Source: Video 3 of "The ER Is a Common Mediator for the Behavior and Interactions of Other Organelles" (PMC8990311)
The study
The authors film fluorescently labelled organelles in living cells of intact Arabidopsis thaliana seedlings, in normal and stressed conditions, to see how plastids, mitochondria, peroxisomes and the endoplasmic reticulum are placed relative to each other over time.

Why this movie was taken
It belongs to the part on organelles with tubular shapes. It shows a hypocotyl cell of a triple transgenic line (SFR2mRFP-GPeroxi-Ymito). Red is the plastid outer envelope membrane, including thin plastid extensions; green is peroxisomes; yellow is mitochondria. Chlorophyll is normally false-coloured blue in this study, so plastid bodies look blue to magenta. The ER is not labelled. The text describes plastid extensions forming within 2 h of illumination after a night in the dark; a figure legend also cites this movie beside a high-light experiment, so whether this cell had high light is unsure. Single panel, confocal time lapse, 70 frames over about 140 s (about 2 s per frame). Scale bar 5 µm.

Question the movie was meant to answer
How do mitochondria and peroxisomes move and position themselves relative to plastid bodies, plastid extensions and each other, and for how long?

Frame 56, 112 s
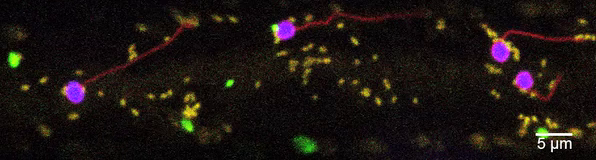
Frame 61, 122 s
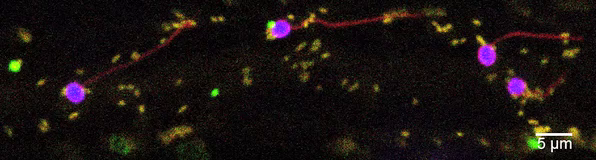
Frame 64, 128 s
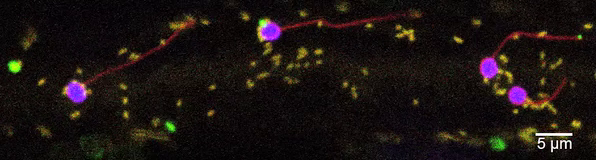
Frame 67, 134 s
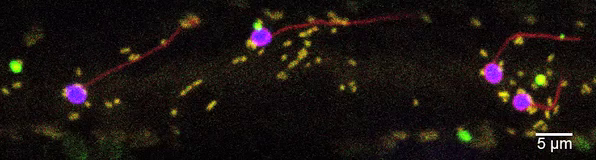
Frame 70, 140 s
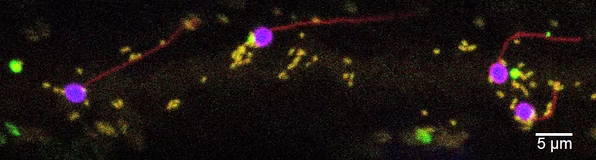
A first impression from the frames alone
One peroxisome stays on a plastid for about 108 s, then lags and catches up as the body moves. Frames show: a peroxisome lodges by about 32 s and stays against the body to 140 s, while most peroxisomes in this cell pass plastids within seconds. Between roughly 120 and 134 s the body drifts sideways and downward. The peroxisome keeps up along one direction but lags along the other, reaching the top of the body, and by 136 s it slides back to the side opposite the stromule. My rough readings put the centre-to-centre distance near 1.2-1.6 µm throughout. Inference: a link that allows sliding but limits distance would give lag and catch-up. An ER pocket around the plastid, or rotation of the plastid itself, could do the same. The near return to the side opposite the stromule hints at a preferred site, but there is only one case.

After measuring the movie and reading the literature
Peroxisome stays on a moving plastid, sliding round
In one living plant cell, one peroxisome stayed against a small moving plastid for about 108 seconds, fell behind round its edge and then slid back; what holds it there was not tested.

What was not tested comes first: this movie has no ER label, depth or force measurement, so the cause of the contact is open. The count is one peroxisome on one plastid in one cell.

That peroxisome does settle and stay. Two reach the second plastid by 30 s; one appears to leave at once, the other is at the rim in all 54 frames from 17 to 70, about 108 s. Its centre stays 1.40-1.82 µm from the plastid centre although the plastid wanders over 3.5 by 1.75 µm. Standing still would have left it behind in 48 of 54 frames. Steps correlate well up to frame 56, but only weakly in frames 56-70, and the value over the whole contact barely exceeds its time-shifted null. A free peroxisome stayed within 1 µm for 43 of 52 tracked frames with no plastid near, so a long stay alone means little.

The lag is real. The plastid moves left and down, the peroxisome falls behind and lies on top by frames 66-67, and the stromule exit hardly turns. It then travels over 2 µm in two frames and ends nearly opposite the stromule. In-plane rotation of the plastid does not account for this.

The reader's link is partly supported. A limit on distance with sliding fits. But the plastid is almost still during the jump, and the peroxisome overshoots, which points to a local pull; mitochondria gather on that side. I considered a collar shared with mitochondria. The pictures speak mainly against it: the crescent of mitochondria stays at the left while the peroxisome goes to the top, and only one small companion seems to travel with it. A sleeve of cytoplasm and ER is still my best guess, at about even odds; a mobile direct tether is the main rival.

Lasting contact recurs in Movie 8 under hypoxia, about 150 s with a shifting position and not always touching. Movie 2 looks similar but was not tracked. The fast catch-up was not found again.

The source paper already reports dwell times, organelles seeming to move around chloroplasts, and three organelles travelling together for up to 4 min, and places ER between them. Tweezers work, read through a review, found chloroplast-side peroxisomes harder to move. What is left as new is one measured natural trajectory. Fast z-stacks with an ER marker, tracking both organelles' angles, would decide.

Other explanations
1. Direct but mobile peroxisome-plastid tether, about 25%. For: narrow separation, co-motion to frame 56, peroxisome parting from the mitochondria during the lag, tweezers literature. Against: the jump occurs after the body has stopped, and overshoots. Not excluded.
2. Actin or streaming moves the peroxisome along the rim, about 15% as the whole story, and a likely driver of the catch-up in any model. For: about 1.5 µm in one 2 s step and a second step in the same direction, with mitochondria gathering on that side. Against as the sole cause: 54 frames at the rim.
3. Chance stay, about 5%. For: a free peroxisome stayed within 1 µm for 43 of 52 tracked frames with no plastid near, and the whole-contact correlation barely exceeds its null. Against: the body moved far enough to leave it behind, and a walk of its own shuffled, sign-flipped steps stays within 2 µm in 0.01% of runs (a crude null that ignores persistence).
4. In-plane rotation, under 5%: the exit stays put while the peroxisome goes back about 60 degrees; in frames 67-70 it turns about 18 degrees in the same sense, against the peroxisome's 85-95. The stromule may be held at its far end, and out-of-plane rotation is not testable.
5. Different focal plane: not excluded without a z-stack; the peroxisome stays sharp at the rim, which argues against it only weakly.

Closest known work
Nearest opened: PMC8990311 (source). Same: small organelles staying at and moving round plastids and travelling with them, explained by the ER. Different: dwell classes, no trajectory of one peroxisome. Left as new: one measured natural lag and catch-up.
PMC4809892 (review, opened by passages): reports Gao et al. 2016, where peroxisomes beside chloroplasts were harder to trap and move than free ones, and Oikawa et al. 2015 with a femtosecond-laser push; same idea of attachment, but forced displacement. Gao 2016 (PMC4704594) could not be opened.
PMC9632854 (opened, only the reference list returned; judged from abstract): 3D measurement of peroxisome-chloroplast interaction.
PMC13012880 (opened by passages): simultaneous motility of several organelles across cell types; no such event in those passages.
PMC4740372 (search abstract only): peroxule-mitochondria interaction in high light, a different pair.

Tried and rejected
- Shared slide with mitochondria: came out mainly against. The crescent stays left while the peroxisome goes to the top; one small companion appears to travel with it, by eye only. No mitochondrion was tracked round the rim.
- Step correlation in frames 56-70 is weak (0.15, 0.17), and the whole-contact value is barely above its null.
- Field motion by block matching: weak in frames 60-64 (r 0.36-0.51, one shift of -8,5), so bulk flow in the early drift is unsettled; in frames 65-68 the field moves 0-1 px while body or peroxisome moves 2-11 px. A first try failed on a software argument.
- Movie 8 detection sometimes picked mitochondria; used only where it agrees with the picture.
- A second quiet peroxisome near x = 346 was lost by the tracker at once and is not used.
- Contact count on the other plastids: scattered hits of one or two frames, but it needs saturated green and may miss dim contacts, so no rate is claimed.
- Preferred site opposite the stromule: one autocorrelated track, not testable.
- Not run: ER marker, z-stack, tweezers (no such data); angular tracking of mitochondria.

